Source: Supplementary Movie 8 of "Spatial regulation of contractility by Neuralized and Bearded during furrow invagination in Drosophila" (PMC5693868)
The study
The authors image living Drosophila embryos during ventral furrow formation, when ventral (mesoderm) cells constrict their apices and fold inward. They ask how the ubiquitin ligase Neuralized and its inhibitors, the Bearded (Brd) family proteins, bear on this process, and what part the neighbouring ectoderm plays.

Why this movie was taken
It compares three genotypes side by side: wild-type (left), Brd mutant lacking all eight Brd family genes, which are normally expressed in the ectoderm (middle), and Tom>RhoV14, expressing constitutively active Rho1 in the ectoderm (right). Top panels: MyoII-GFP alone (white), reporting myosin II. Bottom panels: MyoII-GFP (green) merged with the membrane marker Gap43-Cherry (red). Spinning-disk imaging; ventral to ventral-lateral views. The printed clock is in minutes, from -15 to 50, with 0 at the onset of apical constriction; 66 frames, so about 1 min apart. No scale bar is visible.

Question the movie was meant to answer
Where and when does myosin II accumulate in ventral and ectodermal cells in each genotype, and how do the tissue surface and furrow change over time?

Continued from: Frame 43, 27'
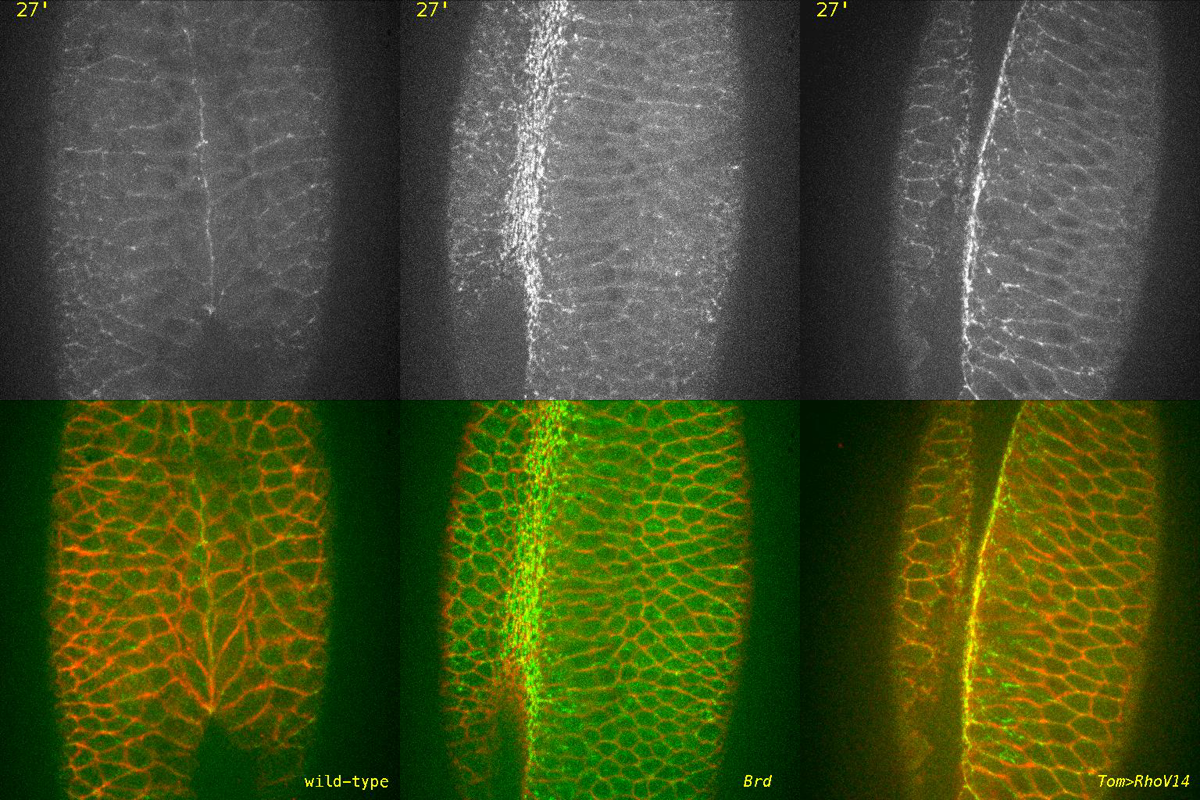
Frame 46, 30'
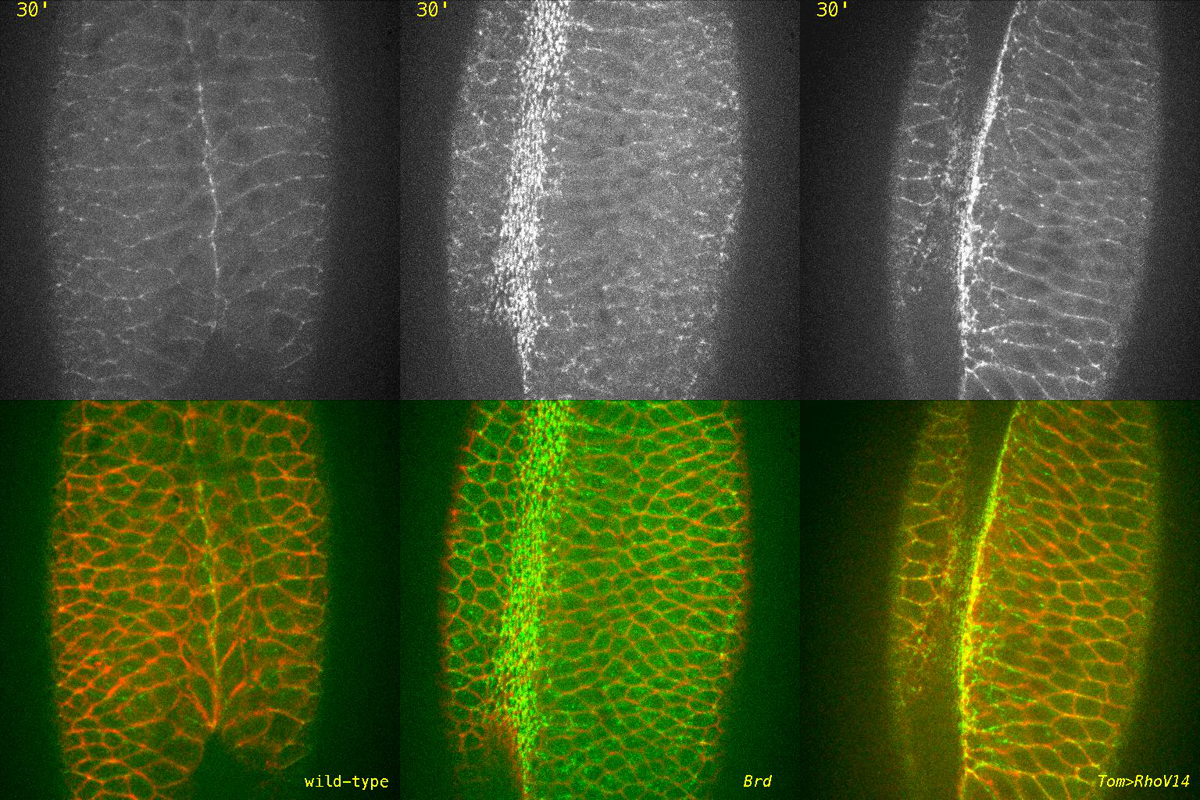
Brd mesoderm continues to lose its fold, which makes rebound more likely than a passing focus shift. Between 27' and 30' its dense MyoII-GFP foci spread into a wider band and reappear over more of the end that had stayed sunken. Some wide-flank cells next to the band become less elongated toward it, as expected if inward pull on them eases. Mesodermal myosin is still abundant, so the tissue is contractile but apparently cannot convert that force into a stable fold. In the ectoderm, medial-apical foci multiply across the outer part of the wide flank, so a contractile network is building there while the fold fails. Whether its tension pulls the mesoderm out is an inference.

RhoV14 keeps its cleft, although from 29' the smooth myosin strip broadens into separate foci along its middle, and foci return on the opposite lip. The narrow flank comes into clearer view at the same moment, so a small change in height or tilt is as likely as mesoderm re-emerging. Myosin persists on borders running toward the cleft.

Wild-type flanks keep their myosin-lined seam. MyoII-GFP marks more borders perpendicular to the midline while the tissue flows along the axis, consistent with germband extension.

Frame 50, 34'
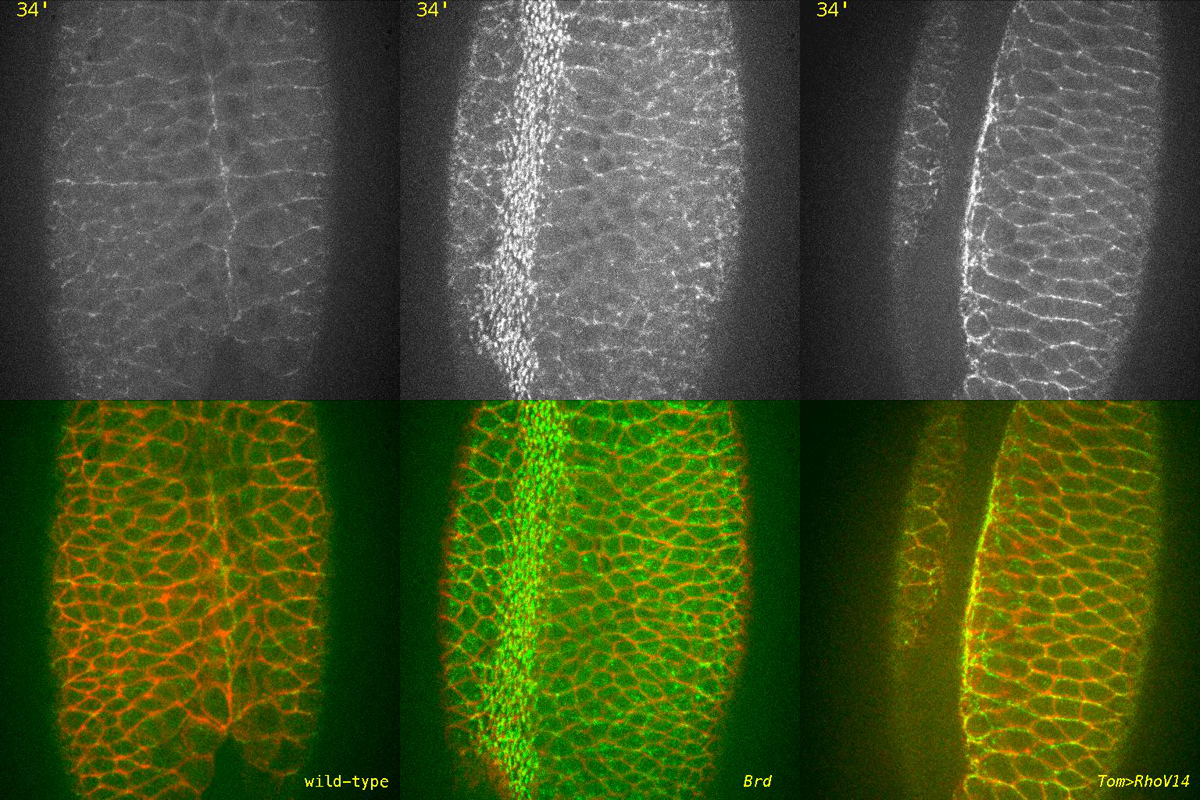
Brd mesoderm has now lost its fold along the whole field: dense MyoII-GFP foci on small apices replace the last narrow, sunken end by 34'. The apices remain myosin-rich and crowded, so failure to hold the fold is not explained by myosin loss. Brd ectoderm now carries medial-apical foci over roughly three times as much of its cell interiors as wild-type, and marks more borders running toward the band. It also flows along the axis about as fast as wild-type did, so germband extension begins despite the unfolded mesoderm.

RhoV14 mesoderm goes the other way. Foci on the opposite lip vanish, the cleft clears and the wide-flank strip thins and smooths, so their return at 30' was brief. Wide-flank cells sharpen myosin at their borders with little inside the apices, and they flow far less along the axis than the other two. One lip cell rounds up with a myosin ring from about 32', possibly entering mitosis.

Wild-type keeps its seam closed, though its midline myosin weakens. A line of myosin across several cell borders perpendicular to the midline, traceable since about 22', strengthens, perhaps a parasegment-boundary cable. Larger, rounder cells near the gap may be preparing to divide.

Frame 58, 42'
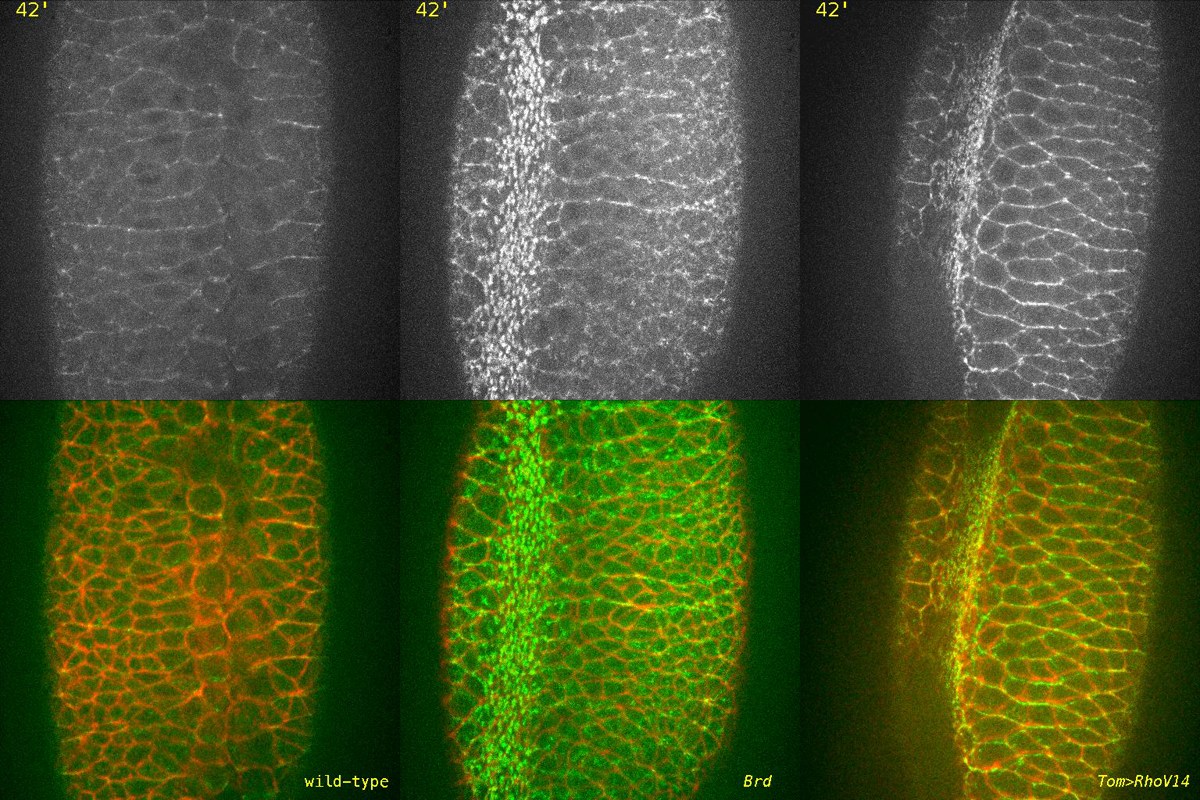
RhoV14 mesoderm now loses much of its fold. The cleft and its smooth lip strip hold until about 38'; from 39' the strip broadens, and by 41–42' a band of MyoII-GFP foci on tiny apices fills much of the former cleft, meeting the narrow flank. As in Brd, the mesoderm stays contractile while being drawn back out, probably by tension in the surrounding ectoderm. A focal shift could contribute, but a second RhoV14 embryo (Supplementary Movie 9) re-exposes tracked mesoderm cells at the same time. RhoV14 ectoderm differs from Brd in where it places myosin: strong at cell borders, weak inside apices.

Brd mesoderm remains at the surface, its foci coarser and more spaced, perhaps because apices are starting to stretch. Its ectoderm keeps building a medial-apical meshwork. A myosin cable perpendicular to the band, probably the line first faintly visible at about 26', now strengthens across the wide flank, so supracellular boundary tension can arise without internalisation.

In wild-type, the last gap closes or is carried out of view with the flowing tissue by about 38', and midline myosin then fades. Large, rounded cells line the former seam, probably mesectoderm entering mitosis, though no division is visible yet.

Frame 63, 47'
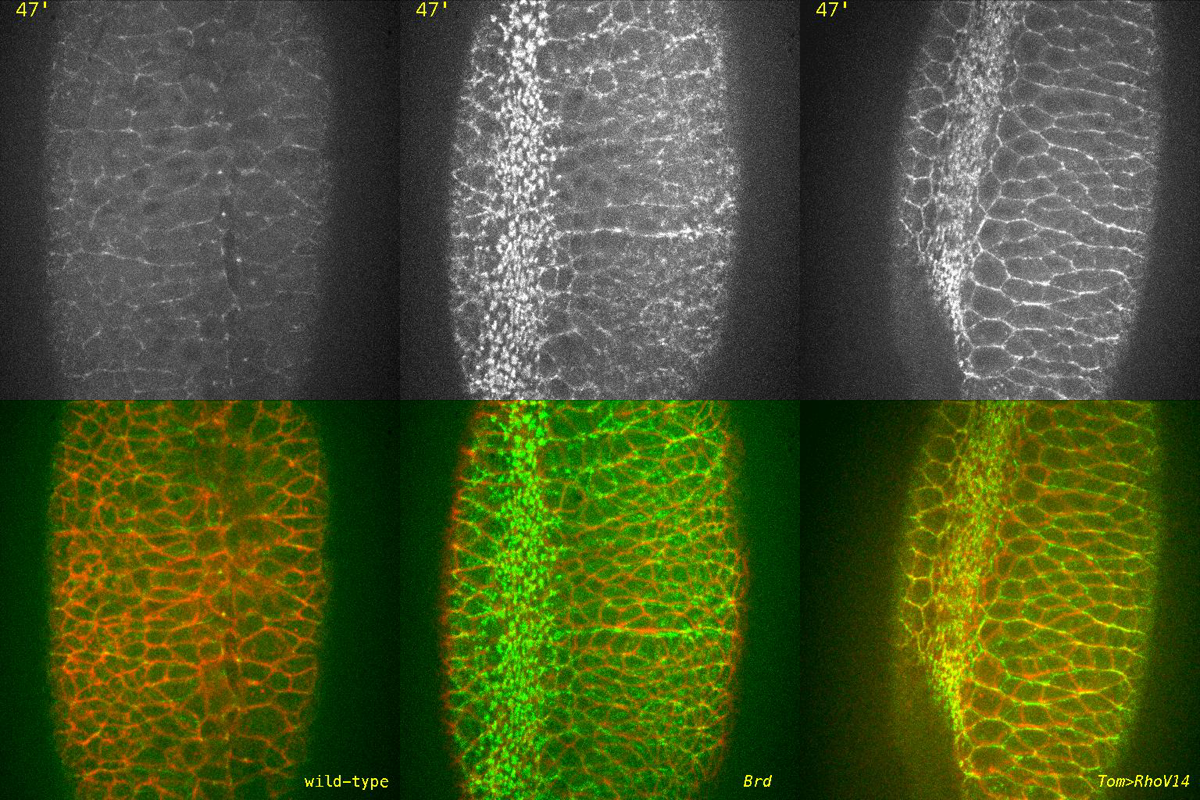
Wild-type midline cells are dividing. At 43' a bright MyoII-GFP bar spans a rounded midline cell; within a minute it shortens to less than half, and by 45–46' it is a point, as a cytokinetic ring would close in about two minutes. By 45–46' more bars cross cells on either side of the seam and shrink to points in turn. The bars run perpendicular to the midline, so these cells split along the body axis. They are probably mesectoderm, which in other work meets at the midline and then undergoes one round of oriented divisions that help axis elongation (PMC12951602). A narrow gap opens along the seam by 46–47'.

RhoV14 mesoderm continues to unfold, now resembling Brd. Its MyoII-GFP-rich apices widen from a thin strip into a band several cells across, tapering toward the end where the fold persists longest. Narrow-flank cells spread into view beside it, as expected if the cleft is flattening outward. The flanks keep strong junctional myosin, so resistance from contractile ectoderm remains plausible.

Brd mesoderm stays exposed, with coarse foci on small apices. Its ectodermal cable straightens and brightens, suggesting sustained supracellular tension, as axial flow slows. Medial-apical foci on its flank remain dense.

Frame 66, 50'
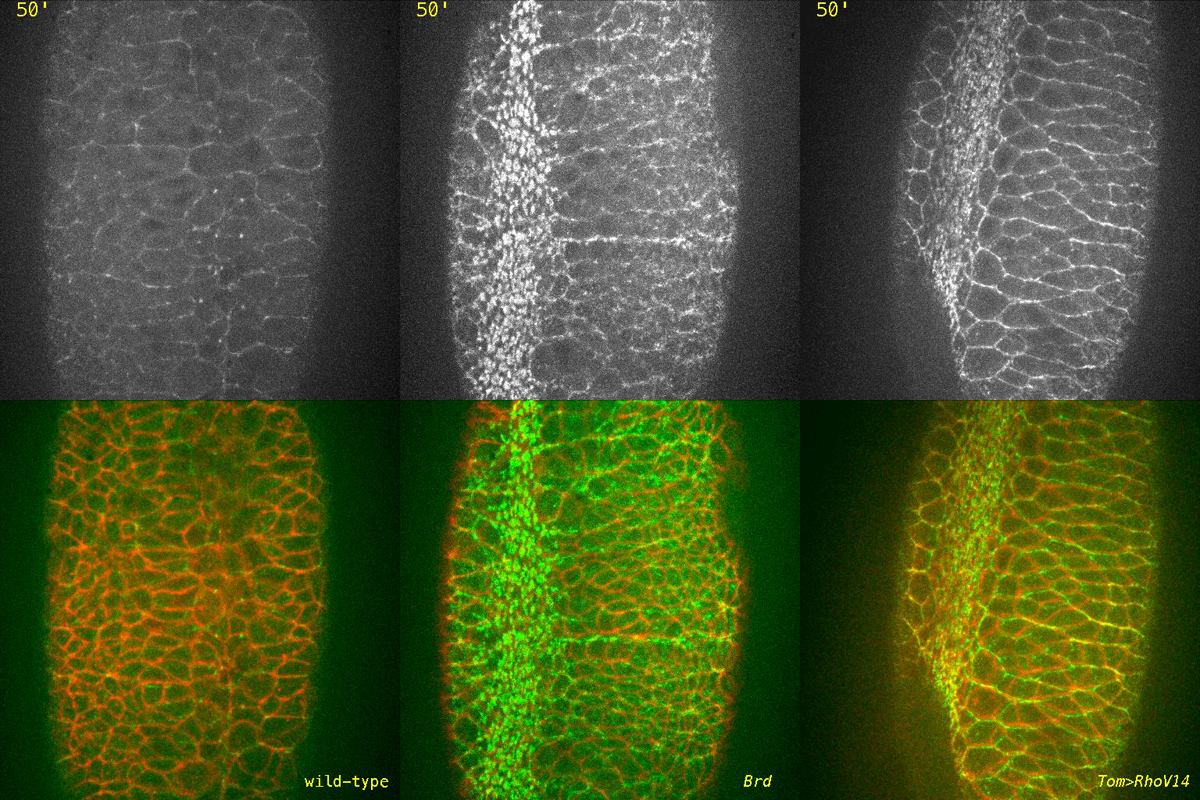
The three tissues end in different states, with little further change in the altered embryos. RhoV14 mesoderm has nearly stopped unfolding: its band of MyoII-GFP-rich apices holds roughly the same width from 47' to 50' and still tapers toward the end that stayed folded longest. Mesodermal contraction and resistance from the surrounding ectoderm may be close to balance. Brd mesoderm also stays exposed with dense foci, and its ectodermal cable persists. The wide-flank margin becomes indented by 50', perhaps because a neighbouring region is folding or moving.

Wild-type ectoderm closes the narrow midline gap, and cell outlines now meet across it. Compact MyoII-GFP points, several in pairs on either side of the seam, remain where cytokinetic rings closed, as expected of midbodies.

Overall, both manipulations leave mesodermal myosin recruitment intact yet prevent lasting internalisation, and each loads the ectoderm with myosin differently. Brd ectoderm has a medial-apical meshwork, covering several times more of its cell interiors than in wild-type; RhoV14 ectoderm concentrates myosin at borders, about twice wild-type coverage. That shared outcome from two kinds of ectodermal contractility supports ectodermal resistance, although tension was not measured.

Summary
Ventral furrow formation depends on mesodermal cells pulling with apical myosin II while the ectoderm yields. All three epithelia are flat, with diffuse MyoII-GFP, at -15'. Wild-type mesoderm gathers medial-apical myosin by 3', begins folding by 6–7', and is internalised along the field by about 12'. Its flanks stretch, meet along much of the midline from about 13', and from about 18' flow along the axis as the germband extends. Brd and RhoV14 mesoderm also recruit myosin and constrict, RhoV14 slightly early, but remain at the surface at 12'. They sink partially between 14' and 22', then lose the fold: Brd from about 24', fully by 34', and RhoV14 from about 39', partly by 50'. Both end with exposed, crowded, myosin-rich apices. As folds fail, ectodermal myosin is abnormal: Brd cells build medial-apical foci from about 26', and RhoV14 cells load their borders. Overly contractile ectoderm is the likely cause, but no tension was measured here.

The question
The movie answers most of the question. Mesodermal myosin and the furrow are clear: all three genotypes carry a midline myosin band at 7', wild-type folds and seals (12', 22'), whereas Brd and RhoV14 fold late and partially (22') before mesoderm reappears (Brd 34', RhoV14 50'). Ectodermal myosin is clear on the wide flanks. Through 12' none shows many medial foci. By 50', bright foci cover about 11–13% of cell interiors in Brd, against about 3% in wild-type and 5% in RhoV14; at borders they cover about 30% in RhoV14, against 8–15% in wild-type. These fractions depend on image contrast, so the medial-versus-border difference is safer than absolute levels. Narrow-flank foci before folding remain hard to assign because both altered embryos are tilted. One embryo per genotype cannot establish cause. Companion movies help: other Brd and RhoV14 embryos repeat the medial foci and unfolding respectively, and Brd embryos given ectodermal myosin phosphatase (Supplementary Movie 10) stay sealed. Other work also cites failed furrows when lateral ectoderm is anchored or made more contractile (PMC9081377).

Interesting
First, mesoderm unfolds while its apices remain rich in myosin, so apical contraction cannot by itself hold a fold. I am fairly sure, because companion segmentations also show mesoderm cells returning. In other work, folding no longer needs actomyosin once past a transitional shape (PMC8896829); these embryos may never pass it. Cross-sectional imaging would show the depth reached, and laser cuts in the ectoderm during unfolding should restore the fold.

Second, Brd ectoderm strengthens a long myosin cable perpendicular to the exposed mesoderm (faint from about 26', strong at 50'), and wild-type has a similar line from about 22'. These may be parasegment boundaries, formed without internalisation. The cable is clear, its identity a guess; co-imaging Engrailed or Wingless reporters and ablating the cable would test identity and tension. RhoV14 ectoderm flows much less along the axis, so excess border myosin may disturb planar polarity; cell tracking would test this.

Third, rounded wild-type midline cells divide: from 43' to 48' myosin bars across them, perpendicular to the midline, shrink to points in about two minutes each. I am fairly sure these are cytokinetic rings in cells splitting along the body axis; mesectoderm identity is a guess. Histone and Sim reporters would test it, and string mutants should lack the rings.

